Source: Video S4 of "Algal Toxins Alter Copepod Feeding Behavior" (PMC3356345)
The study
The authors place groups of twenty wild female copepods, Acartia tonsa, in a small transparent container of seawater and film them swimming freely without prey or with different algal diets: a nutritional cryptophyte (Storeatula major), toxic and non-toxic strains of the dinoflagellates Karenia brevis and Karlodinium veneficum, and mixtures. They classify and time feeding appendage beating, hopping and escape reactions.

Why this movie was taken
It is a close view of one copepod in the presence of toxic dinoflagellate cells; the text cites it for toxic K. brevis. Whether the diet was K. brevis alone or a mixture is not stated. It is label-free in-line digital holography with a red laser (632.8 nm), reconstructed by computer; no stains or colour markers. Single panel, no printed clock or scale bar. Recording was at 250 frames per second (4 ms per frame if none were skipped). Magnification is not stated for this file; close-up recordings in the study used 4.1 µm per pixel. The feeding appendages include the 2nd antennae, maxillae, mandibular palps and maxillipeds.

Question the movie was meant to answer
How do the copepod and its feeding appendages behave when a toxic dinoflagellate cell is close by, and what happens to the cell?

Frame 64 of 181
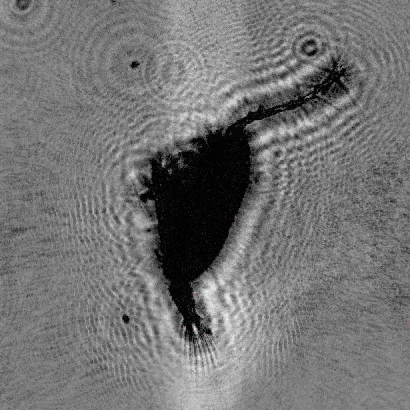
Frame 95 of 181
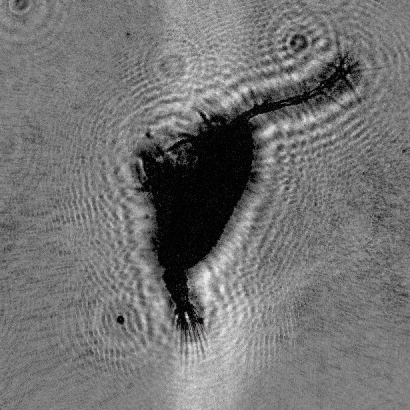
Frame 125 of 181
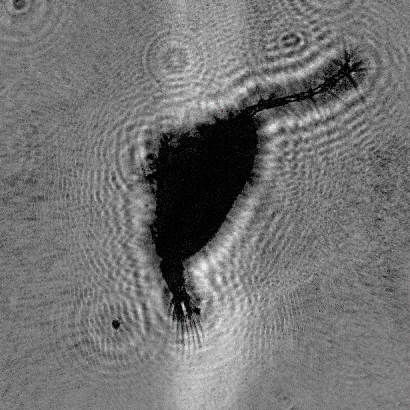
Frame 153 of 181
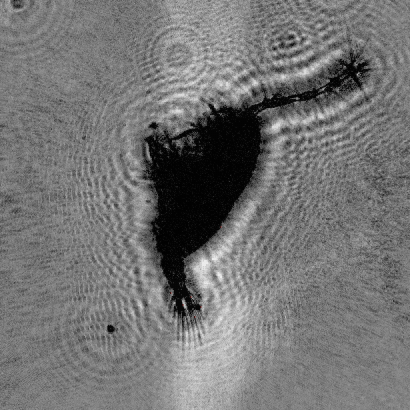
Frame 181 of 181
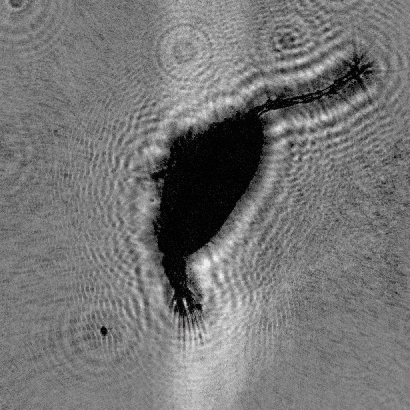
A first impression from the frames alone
One probable algal cell is kept at the beating limbs for about 22 strokes without a break in the rhythm. Frames: the incoming cell is swept in at about frame 88. A compact spot of similar size then rides out and back with the strokes (frames 95, 103, 119, 134, 150, 153, 165, 170), reaching nearly the same place at full opening, and the limbs do not pause. Knowledge: capture of a single cell is generally followed by ingestion or rejection, often with altered limb motion. Inference: handling is prolonged while pumping continues. Possible causes are difficulty moving a large or distasteful cell to the mouth, repeated tasting, or a cell stuck to setae. With no non-toxic comparison, toxin cannot be named as the cause.

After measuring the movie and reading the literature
Snagged algal cell rides the beating feeding limbs
In one filmed event, an algal-sized particle swept into a copepod's feeding limbs is seen at all 23 successive limb openings (about a third of a second) while the limbs keep beating at about 64 times a second, and no release is visible before the clip ends.

This is a single event without a control, and three tests that a cause would need could not be run: refocusing in depth, faster sampling, and comparison with beads or non-toxic cells. What follows is therefore about what happens, not why.

A copepod in Video S4 draws water past its head by beating its feeding limbs. A dark, compact particle advances towards them by about 15-19 pixels per stroke and meets them at frames 88-89. Then the advance stops. The spot is found in the same body-centred zone at 23 of 23 limb openings from frame 88 to 173, but at 0 of 12 earlier peaks. Net drift falls to about 0.4 pixel per stroke. The span is 22 strokes, or 340 ms if no frames were skipped.

The spot is not a limb, since the same limbs open earlier without it. Its area, 37 +/- 6 pixels, matches the approaching cell, although it looks larger late (43-50 pixels). It is often hidden between openings, and small faint spots pass nearby, so continuous identity is inferred. I also infer that fine, unresolved setae hold it.

The limbs do not pause: every interval is three or four frames, at 65.0 Hz before and 64.5 Hz after. A slowing of up to 3% is not excluded. Signal amplitude in the limb box falls from 0.146 to 0.103, but the body drifts through that box, so stroke size is undecided.

The event itself is in the source. The legend calls it a toxic dinoflagellate becoming entangled, and the text says such a cell is pushed away. The paper also gives about 60 Hz beating on all diets. Figures 2 and 4, which I opened, show no held cell. The supplement on rejection was not available and may hold more. The clip does not show a completed rejection: the particle is present at frame 174, the limbs close, and none is seen free by frame 181. It could be hidden, swallowed or released behind the body.

The duration is not remarkable: nauplii of the same species handle ordinary prey for 100-400 ms, and another adult copepod rejects two toxic and one non-toxic alga at similar rates. The paper's other movies offer no comparable capture.

Verdict: a real, well-counted but already described event. Passive entanglement during continued beating fits best; prolonged tasting remains possible. What is added is a number and a caution about the rejection claimed for this clip.

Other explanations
1. Limb tip. Against: 0 of 12 earlier peaks show it, with the same limbs visible. A limb-like false hit at frame 70 lies outside the zone. Likelihood 0.03.
2. A series of different particles. Against: 23 of 23 openings, mostly same size. For: hidden between openings, larger late, and small faint spots pass nearby. Likelihood 0.05.
3. Free cell trapped in oscillating flow. For: tracers near Leptodiaptomus oscillate with the limbs. Against: the cell drifted in steadily until contact, then stopped. Likelihood 0.07.
4. Active tasting or prolonged handling. For: 100-400 ms handling in A. tonsa nauplii; amplitude change here not excluded. Against: no pause. Likelihood 0.25.
5. Active rejection, as the source says. The spot moves out with each stroke but is back at every next opening; no release is visible, though hiding behind the body or swallowing at closing is possible. Cannot tell.
6. Toxin-specific effect. Cannot tell: one event, no control.

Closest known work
Nearest: PMC3356345 (opened), the source; same event, called entanglement then pushing away. What is left is only the count (23 openings, 340 ms), no pause in beating, and no visible release.
PMC3483301 (opened passages): A. tonsa nauplii handle Rhodomonas for 100-400 ms (means 343.5 ms NII-III, 206.7 ms NIV-VI). Similar duration, ordinary prey; differs in stage, ambush mode and changing limb motion.
PMC10571817 (opened passages): 1000 fps video of Paracalanus parvus; rejection on touch, average 4.8-8.2%, no significant difference among two toxic and one non-toxic alga. It summarises Xu et al. on captured-then-rejected cells in Temora (second hand). No per-cell stroke count in the passages read.
PMC6882890 (opened passages): particles oscillate with limbs at 34 Hz near Leptodiaptomus.
PMC10336373 (opened passages): Centropages handling diatom chains; about 181 ms to swallow one.

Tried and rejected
Limb tip: rejected (0 of 12 earlier peaks against 23 of 23 later openings). Different particle each stroke: unlikely, not excluded. Repeated or blank frames: none. Released cell after closing: none found. Pause after capture: none; slowing up to about 3% not excluded, amplitude fall (0.146 to 0.103) confounded by body drift. Same detector in S5 and S1: no persistent spot, weak evidence only. Eight literature searches gave no per-cell stroke count for entangled cells. Not run because impossible here: refocusing, sub-stroke timing, control encounters.

